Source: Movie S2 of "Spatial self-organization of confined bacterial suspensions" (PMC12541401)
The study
The authors sandwich droplets of swimming Escherichia coli (strain W3110, constitutively expressing green fluorescent protein) between two flat glass plates 130 µm apart, at 30 °C in a humid chamber, and vary droplet size and cell concentration. The plates are oxygen-impermeable, so oxygen enters only from the air-liquid interface at the droplet perimeter. The motility buffer holds no metabolisable nutrients, so cells do not proliferate.

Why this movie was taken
It is the large, concentrated case (radius about 3.4 mm, 8 × 10^10 cells/mL), to compare with small dilute and small concentrated droplets. Cells start uniformly dispersed. Single panel, depth-averaged bright-field, whole droplet seen from above; darker means more cells. Imaging starts about 1 min after the droplet flattens. The view looks stitched from tiles (probably 4× objective), which may explain the fixed cross-shaped shading. No clock or scale bar is visible; the frame interval for this movie is not stated.

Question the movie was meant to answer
Does the distribution of cells in a large, concentrated confined droplet change over time, and if so where and how?

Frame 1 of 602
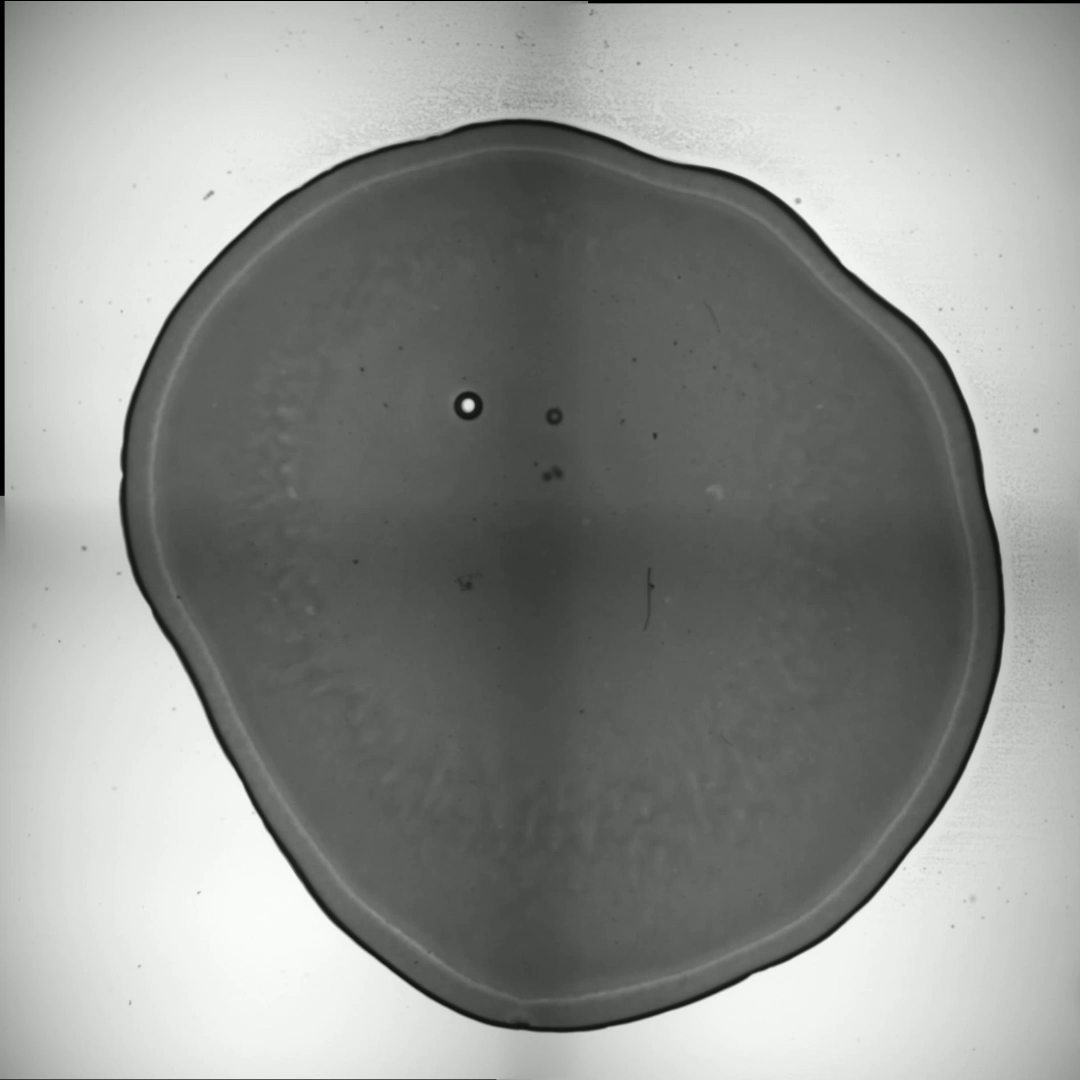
The system is a dense suspension of swimming E. coli, living on stored reserves because the buffer gives them nothing to metabolise or grow on. Each cell turns flagellar motors with proton-motive force, which respiration maintains, so swimming here depends on oxygen. In E. coli generally, the receptors Aer and Tsr sense redox state and proton-motive force and bias runs toward favourable oxygen levels. Oxygen enters only at the droplet perimeter. In sealed chambers about 10^9 E. coli per mL used up their oxygen and stopped swimming within 10 minutes (PMC6534614), so cells 80 times denser could probably do so within about 10 seconds, far faster than diffusion could refill a millimetre-scale interior. The experiment asks whether cells redistribute under a gradient they create themselves; without growth, any local change in density must come from transport.

About a minute after flattening, most of the interior is still broadly even in cell density, apart from the fixed shading cross. The periphery is already organised: a thin pale line, poorer in cells, follows every bend of the edge roughly 0.2-0.25 mm inward. It probably marks where oxygen runs out: in a companion close-up of a small concentrated droplet, a similar cell-poor gap separates swimming cells in the rim from stalled cells inside. Cells beside that limit may have swum out toward the air or strayed inward and stopped. Faint mottling in a broad ring farther in could be uneven density or flow left by squeezing; its cause is unclear.

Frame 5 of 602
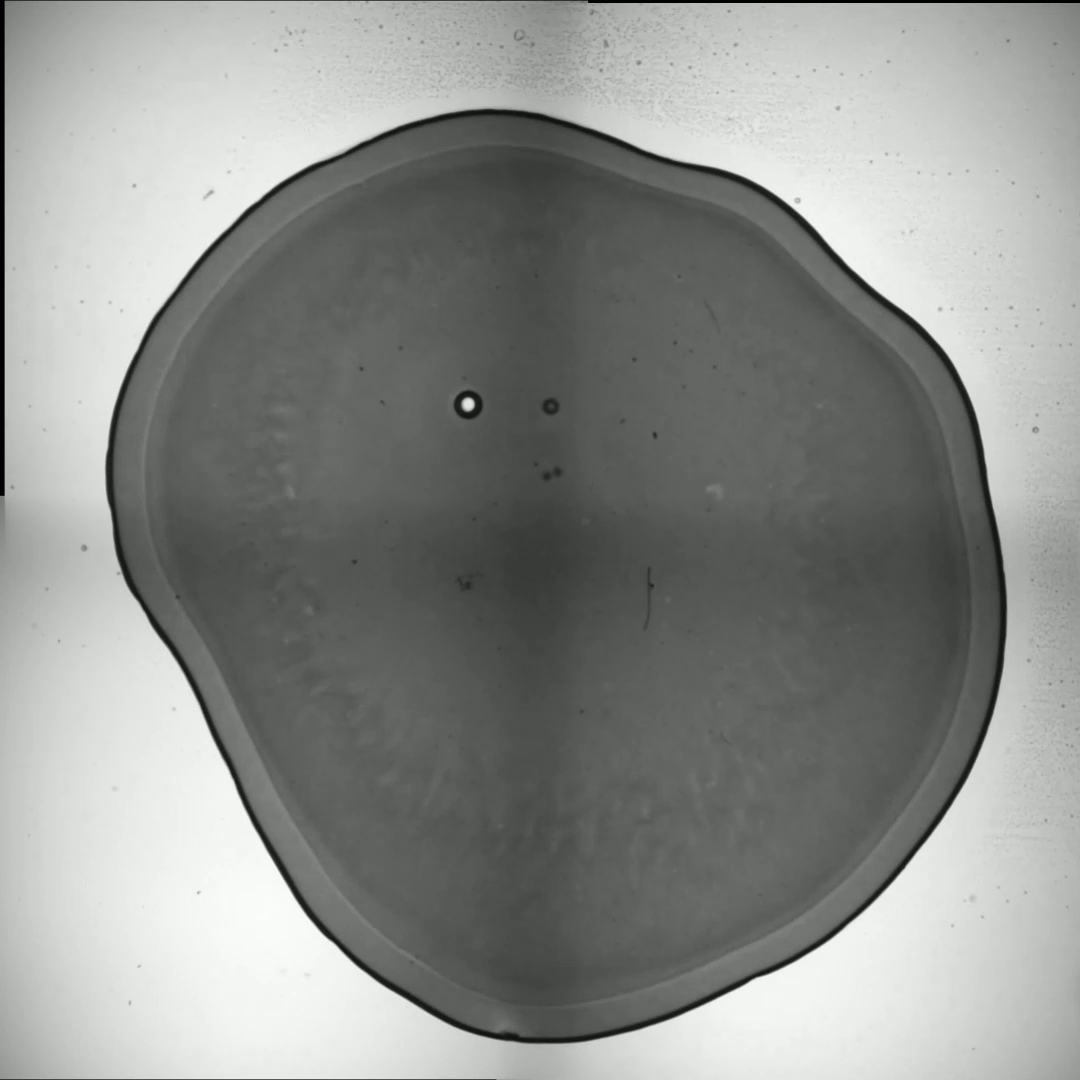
The cells are separating into a sparser periphery and a denser interior. The outer rim, earlier about as dense as the interior, is now distinctly paler, and the pale line is fading into a step with a narrow, slightly denser band just inside it.

Cells are therefore leaving the rim rather than gathering in it. Probably they keep swimming where oxygen enters, wander inward past the depth to which it penetrates, lose proton-motive force and slow or stop. Slowed cells return less readily than fast ones arrive, so they pile up at the oxygen front despite any aerotactic pull outward. Motility is not resolved here, but in the companion close-up of a small concentrated droplet the rim cells swim while those inside the gap stay put.

The droplet is also still spreading, mainly toward its lower left, upper left and bottom, by roughly 0.09 mm, and the rim is now about 0.23-0.28 mm wide. Spreading or condensed water could contribute to its paleness, though neither readily explains the denser inner band. The deep interior and its mottling have barely changed.

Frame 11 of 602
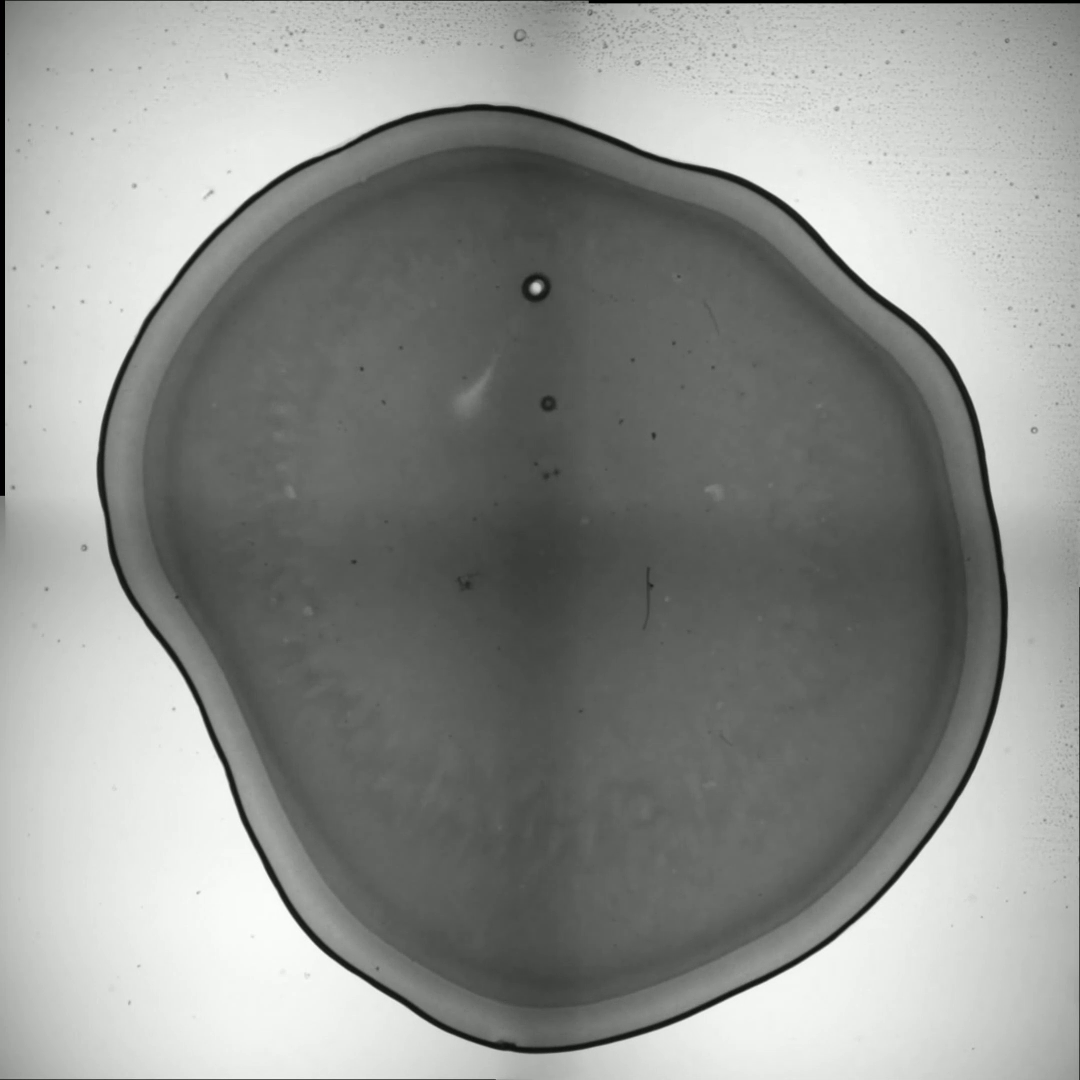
The cells continue to leave the oxygenated periphery and build up at its inner border. The rim has paled much further and evenly around the droplet, while the band just inside it has darkened on all sides. Loss on one side and gain on the other supports inward net transport of cells, probably swimmers arriving from the rim and slowing where oxygen runs out. The oxygen front is already moving inward where the droplet edge is nearly still: the border has receded about 15-45 µm at the top and right. At the lower left, where the edge spread some 80 µm, the border moved outward by about 35 µm instead. The rim is now 0.27-0.32 mm wide, too small an increase to explain the paling by dilution.

In the deep interior, a trapped air bubble has jumped roughly 1 mm, fast at first and then slowing, leaving a comet-shaped, cell-poor wake. The bubble may have depleted cells locally by supplying oxygen, or simply displaced them. The wake stays put with only mild blurring, suggesting little mixing there, as expected if oxygen-starved cells barely swim. The older mottling softens only slightly.

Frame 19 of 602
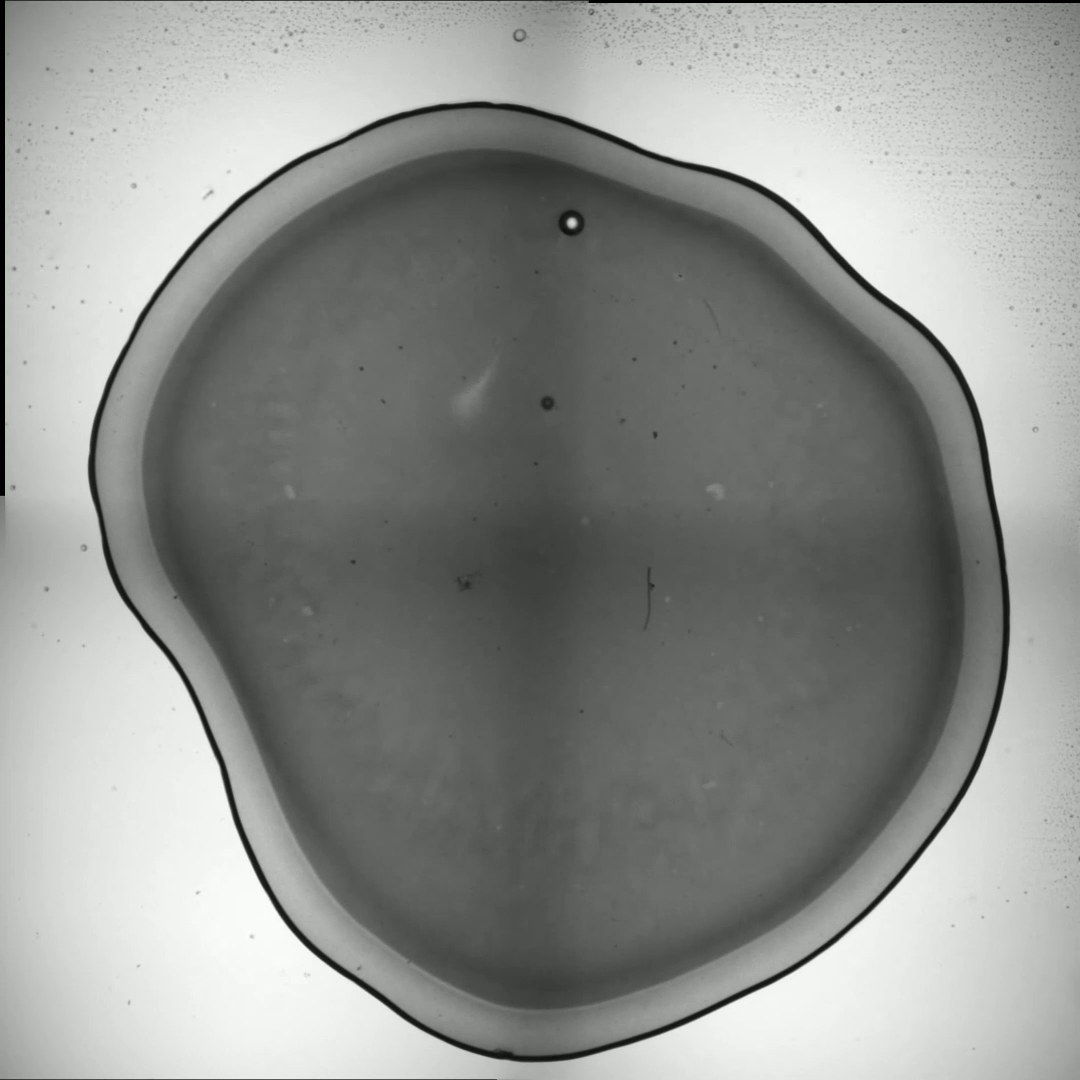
The cells go on emptying the oxygenated periphery into a dense belt just inside it. The rim has paled further all around, and the belt has darkened and now grades smoothly into the interior. Cells past the front probably keep some motility for a while before stopping, which would spread the pile-up inward. The border has shifted only some 20 µm, inward in places and outward in others, so the rim's growth to about 0.30-0.37 mm again owes much to the spreading edge. A slow border beside fast-changing densities fits an oxygen front held by diffusion against respiration.

The bubble crept another 0.5 mm toward the rim, slowing sharply, and left no comparable pale trail. That weakens simple displacement as the cause of the earlier wake: while lingering there, the bubble probably supplied oxygen long enough for cells to disperse. The wake has kept its shape and faded only slightly, so the deep interior still mixes little, consistent with mostly immobile cells.

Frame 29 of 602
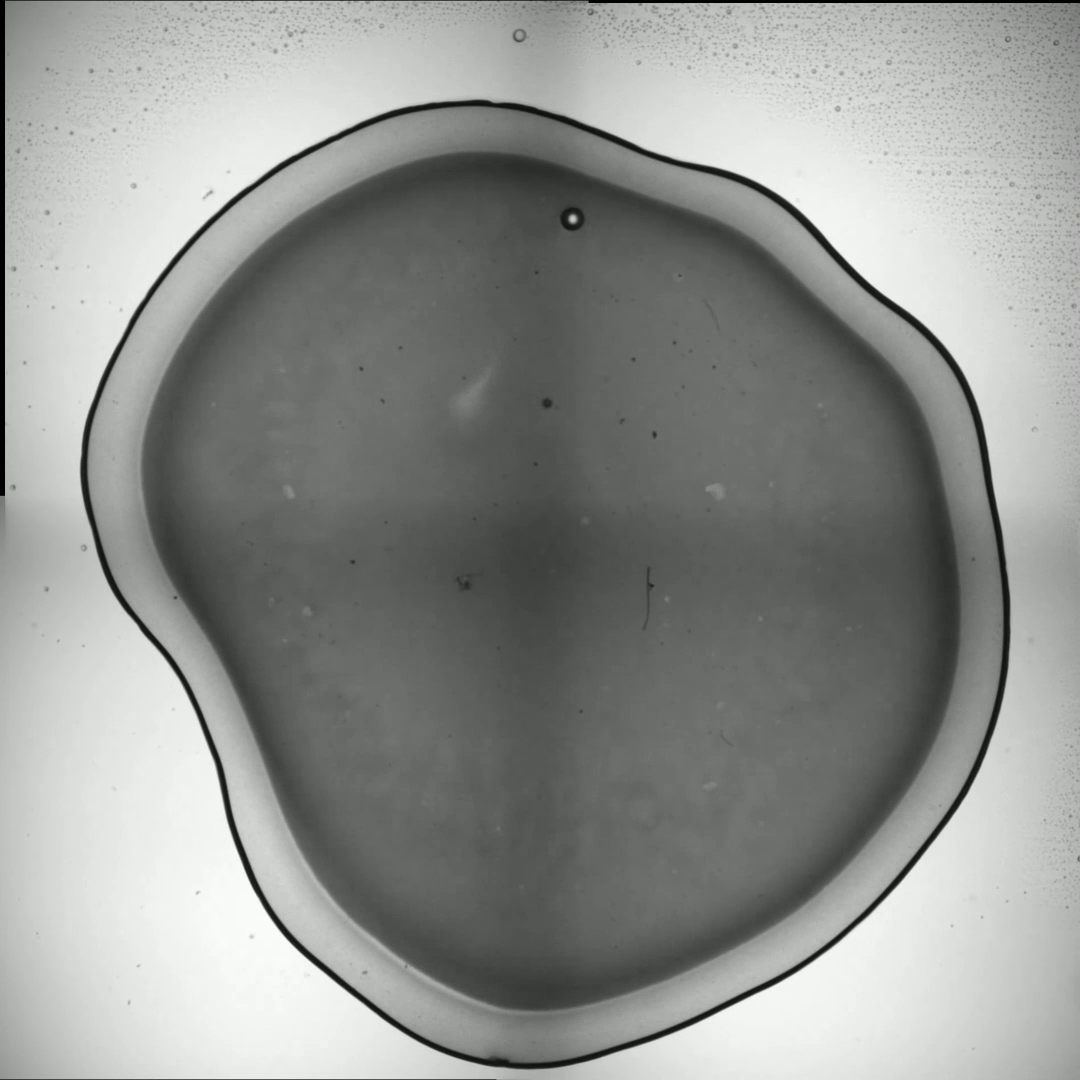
The cells are still draining from the aerated rim into the dense belt, which has darkened all round, and the oxygen front keeps advancing. The rim has widened by about 30-55 µm. Where the droplet edge barely moved, the border receded inward by about 30 µm; where the edge spread most, at the lower left, the border shifted slightly outward. The front therefore seems to keep a distance from the air that lengthens with time. Probably the thinning rim population respires less, so oxygen reaches deeper, wakes cells at the belt's outer face and lets them swim away. The belt's inner flank has not moved correspondingly inward, so the pile-up is being compressed and concentrated rather than spread. The border's sharp edge fits a narrow switch between active and inactive cells.

The bubble has nearly stopped, yet no clear cell-poor halo has formed around it, which weakens my oxygen explanation for its wake, unless its oxygen is exhausted. The wake persists, somewhat fainter but hardly wider, so the deep interior still mixes little.

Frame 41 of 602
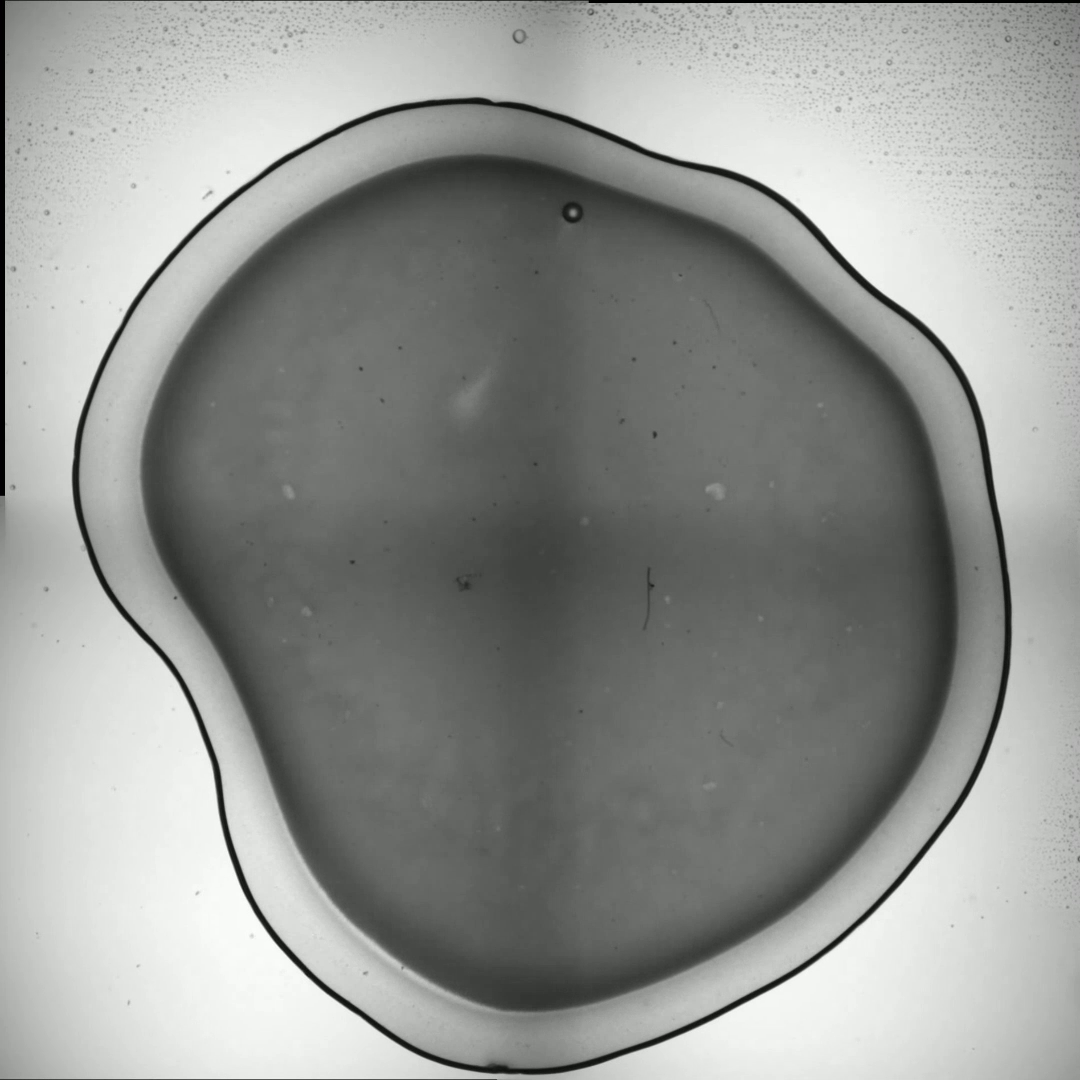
The cells continue to clear the aerated rim, and the oxygen front keeps moving farther from the air, supporting the idea that fewer respiring cells let oxygen penetrate deeper. The rim has widened by roughly 30-75 µm, to about 0.36-0.50 mm. On the right, where the droplet edge barely spread, the border receded about 20 µm; at the lower left, where the edge spread about 80 µm, the border held nearly still. The belt has become denser and slightly narrower, so cells reactivated at its outer face are probably stopping again just deeper in rather than repopulating the rim.

The whole deep interior has also paled evenly, transmitting about 15% more light than at the start while the clear background stayed constant. Stalled cells probably cannot have travelled so far; settling of cells, swelling or stray light from the cleared rim are likelier, so brightness is not a pure cell count.

The large bubble crept some 40 µm toward the rim and shrank slightly, while a small dark body in the interior shrank and vanished, probably a microbubble dissolving. Respiration may be drawing oxygen from both, though surface tension alone can dissolve tiny bubbles. The old wake persists, so the deep interior still barely mixes.

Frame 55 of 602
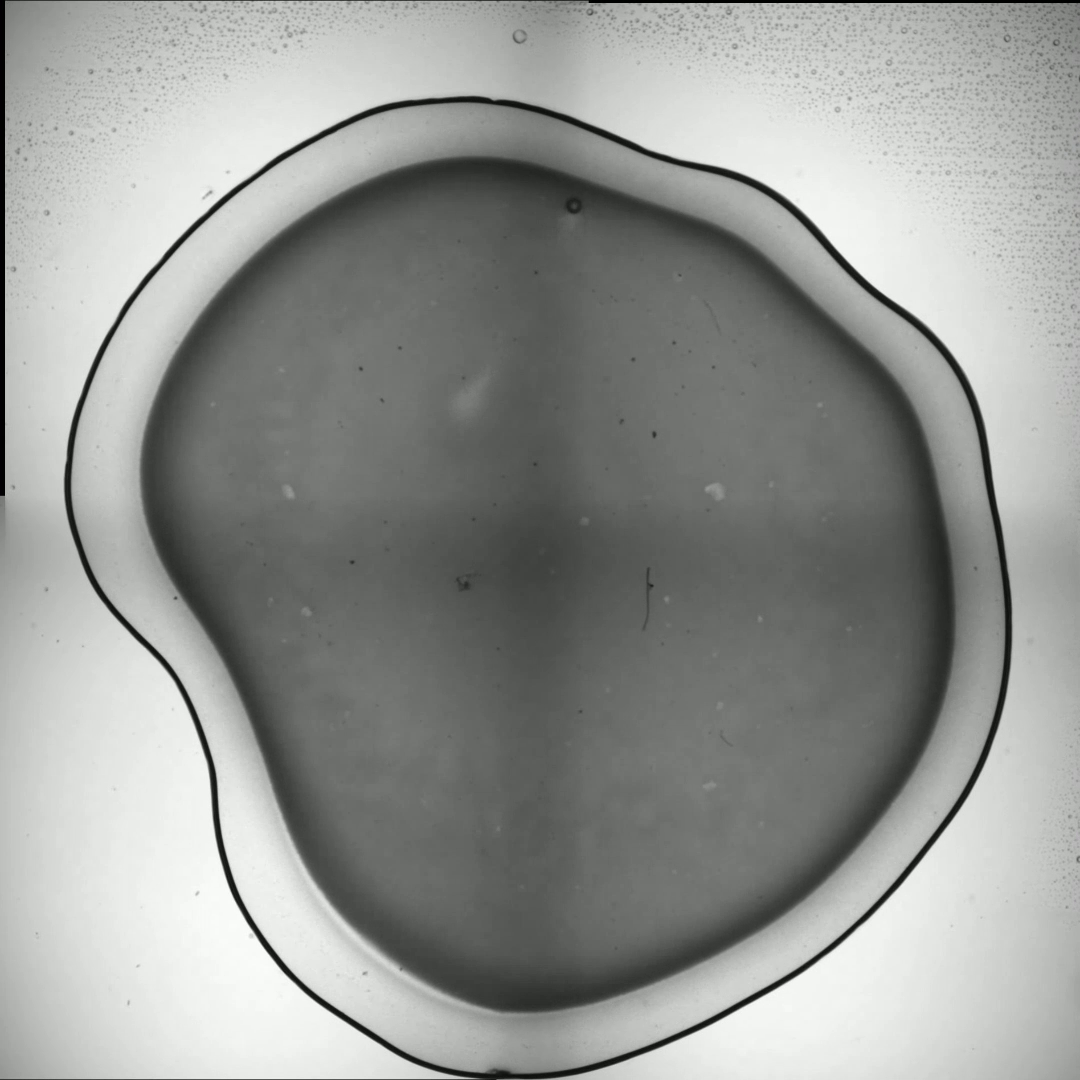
The cells keep giving up ground at the oxygen front without refilling the rim. The border has receded about 15-20 µm at the top and right, where the droplet edge hardly moved, but not at the lower left, where the edge spread some 90 µm. The rim is now about 0.4-0.55 mm wide and still paling, while the belt is denser and a little narrower, so its cells are being concentrated. Along the lower-left face a thin pale line, poorer in cells than the rim outside it, follows the front, as it did around the whole droplet at first. Cells beside the front are probably lost across it faster than rim swimmers replace them.

The bubble has lost roughly a quarter of its diameter while creeping some 50 µm toward the rim. Oxygen is only about a fifth of air, so respiration alone cannot account for that loss; nitrogen must also be dissolving, probably driven by surface tension. A small cell-poor patch now trails it, modestly reviving the idea that its oxygen lets nearby cells disperse, though displacement remains possible. The old wake has lost about half its original contrast yet hardly widened. Sideways mixing deep inside therefore remains slow, and part of the fading may belong to the interior's general paling.

